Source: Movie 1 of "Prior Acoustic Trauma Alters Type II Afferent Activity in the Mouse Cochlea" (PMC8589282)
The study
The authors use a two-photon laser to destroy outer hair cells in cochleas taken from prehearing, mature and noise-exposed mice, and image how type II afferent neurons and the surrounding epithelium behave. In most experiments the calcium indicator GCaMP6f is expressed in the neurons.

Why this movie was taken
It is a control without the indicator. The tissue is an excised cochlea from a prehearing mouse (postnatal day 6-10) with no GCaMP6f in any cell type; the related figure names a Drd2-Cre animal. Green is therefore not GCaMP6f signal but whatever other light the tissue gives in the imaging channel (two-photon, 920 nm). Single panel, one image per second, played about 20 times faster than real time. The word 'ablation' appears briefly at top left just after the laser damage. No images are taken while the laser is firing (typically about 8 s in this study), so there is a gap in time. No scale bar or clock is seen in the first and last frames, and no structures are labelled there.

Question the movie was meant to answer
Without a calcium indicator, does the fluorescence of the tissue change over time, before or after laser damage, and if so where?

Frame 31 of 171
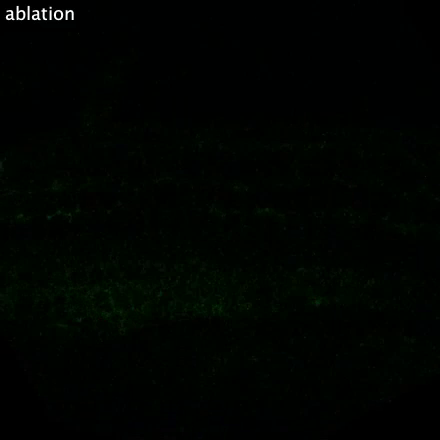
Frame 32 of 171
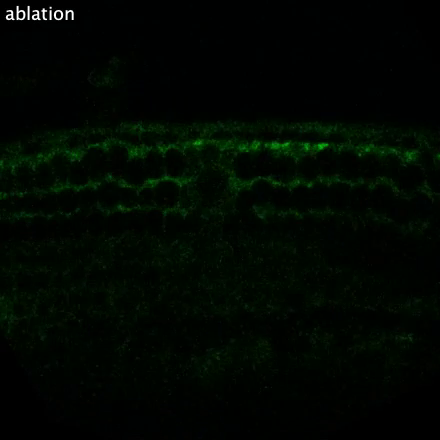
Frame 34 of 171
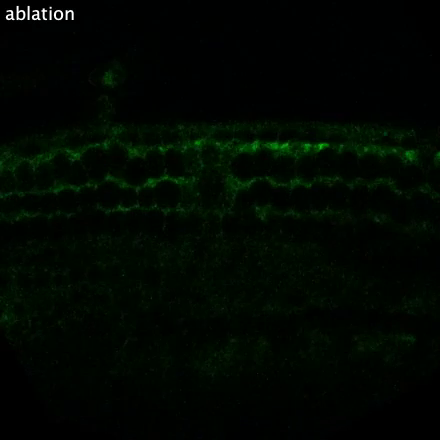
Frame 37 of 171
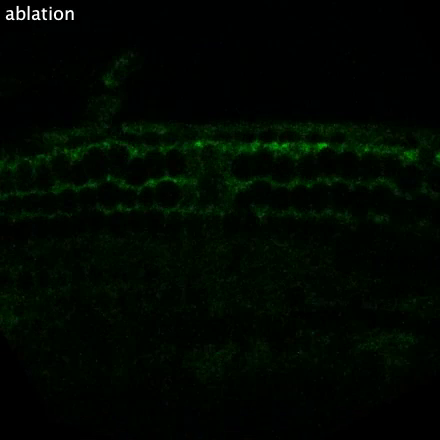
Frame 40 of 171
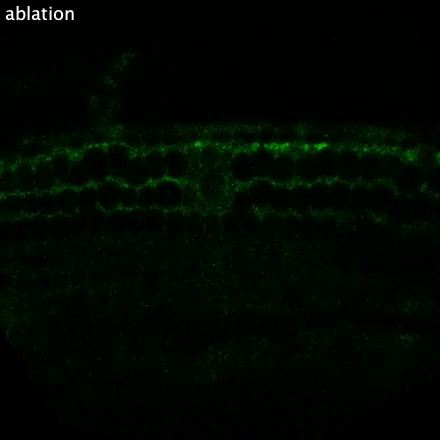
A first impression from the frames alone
The indicator-free glow may be too large for an ordinary redox shift. Seen: strips that are barely detectable at 31 outline whole rows at 32, and the change later reverses in living tissue. Established: activity-linked flavin or NADH signals are usually modest fractions of resting fluorescence. Inference: an apparent several-fold rise needs a strongly subtracted baseline, an unusually large redox swing, another fluorophore, or unexpected indicator. The same laboratory has described such a signal, so the new point is its apparent size. The gap hides the onset, and display clipping may exaggerate the ratio.

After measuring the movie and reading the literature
Sensor-free ear cells brighten several-fold after damage
In one mouse cochlea said to carry no calcium sensor, strips of supporting cells became roughly five to ten times brighter after laser damage and then faded; that looks larger than a change in the natural glow of the metabolic molecule NADH would give, but what glows was not tested.

First, the limits. The decisive tests (dark frame, spectrum, lifetime, genotype) cannot be run on this movie, and it is one animal. The size is checked; the cause is not.

After a laser killed outer hair cells in a cochlea said to contain no calcium indicator, rows of presumed Deiters' cells lit up across the field. On strips picked while bright, grey level goes from 5.3 to 46.6 and back to 6.0. Of 39 far columns, 38 rise at least fivefold and 22 at least tenfold, and 36 end within 1.5 times their start. Picking pixels before the laser gives a smaller answer, 3.5- to 6-fold, because it favours spots already bright. I therefore claim five- to tenfold, not tenfold.

The movie's fraction of bright pixels matches the authors' own plot, so the display was not obviously stretched. Noise statistics could not fix the dark level: fits run from -3.5 to +10.5, partly impossible. With -3.5 the rise is 3.5 to 5.7 fold, with -10 it is 2.5 to 3.7. A 1.4-fold change would need about -90.

Hair-cell interiors between the strips rise only 1.8 times. One patch of strip flashes before the laser, from 4.8 to 21.9, and recovers within five frames. It is the only large event among 63 patches, but it shows the glow does not require the laser. Fading runs from far toward the wound.

The paper calls this signal NGAF and blames changing optical path; that sits badly with strips and interiors differing so much. The laboratory's 2024 paper suggests NADH and already describes isolated flashes. Full respiratory block raised NADH fluorescence only about 1.4 times in another cell type, so NADH alone looks too small, by comparison and not by test.

A similar size is already in print: Figure 7E plots NGAF at nine- to tenfold, in a GCaMP6f-carrying mouse. Mature NGAF averages rise only about 2.5 times (Figure 8F). Movie 3 repeats the glow but also carries GCaMP6f. What is left as new is the fold size in the indicator-free animal and its conflict with both explanations.

A native, unidentified fluorophore leads at 42%; unexpected GCaMP6f follows at 32%, since low rest, large range and brief flashes are what GCaMP does, against the authors' negative staining. A flavin swing is 15%. NGAF serves as a stand-in for epithelial activity, so its source deserves a spectrum and reporter-null mice.

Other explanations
1. UNEXPECTED GCaMP6f in supporting cells (leak, ectopic recombination, genotype error), about 32%. For: dim at rest, large range, green at 920 nm, brief spontaneous flash. Against: stated absence and negative immunostaining. This animal's exact genotype is not in the passages read; the movie cannot exclude it.
2. FLAVIN with a large redox swing, about 15%. For: excited near 920 nm, green emission; at the low end (3-5x) the swing needed is less extreme. Against: needs a mostly reduced resting pool and little other resting glow (inference). No comparable measured range found.
3. OPTICAL PATH or shape change (source paper), about 6% for strips; fits the small Kölliker's organ rise better. Against: strips several-fold beside interiors at 1.8x.
4. DISPLAY SCALING or a subtracted baseline making a small change look large, about 4%. Against: match to Fig 5D; no zeros in strips. An undetected offset would shrink the ratio, and the offset fit cannot settle it exactly.
5. FOCUS SHIFT or distant laser photoproduct, about 1%. Only sideways shift was measured; axial shift was not. Against: the pre-laser flash, and strips fading at different times in the same plane. A photoproduct is likely at the wound core, which stays bright.

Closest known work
NEAREST: PMC8589282 (source, opened). Same movie and signal; Fig 7E plots about 9-10 fold NGAF in a GCaMP6f-carrying mouse. Left as new: a fold figure for the indicator-free animal, the contrast with OHC interiors, and the argument that the strips fit neither proposed cause well.
PMC10899329 (opened; same laboratory, 2024): NGAF wave speed, isolated spontaneous transients of 9.5 s, proposes NADH. Our pre-laser flash is the same kind of event, so not new. It calls NGAF 'much weaker'; passages read give no fold size or fluorophore test.
PMC3731613 (opened in part; rat type-1 cells): NADH 136-144% of control under respiratory block; different tissue and excitation.
PMC6906381 (opened in part): cochlear NAD(P)H lifetime imaging at 720 nm; no acute laser damage in passages read.
PMC3882276 (opened in part): cortical flavoprotein imaging; no usable size.
PMC6312409 (abstract only): supporting-cell calcium waves.

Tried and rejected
An unqualified 'tenfold' claim: dropped, because pre-picked masks give 3.5-6.0x. 'At least fivefold under most offset fits': dropped, because at -3.5 pre-picked strips give 3.5x and only 29 of 39 columns keep 5x. Noise-based offset as a calibration: rejected as unstable, with some fits above the bath level. Saturation: only the text label saturates. Sideways drift: at most 0.2 px. Duplicate frames: none. A wide frame-12 mask mixed in the Kölliker's organ event and was replaced. Movie 3's first background mask was empty and was replaced. Searches for flavin fold sizes in comparable tissue gave nothing usable.

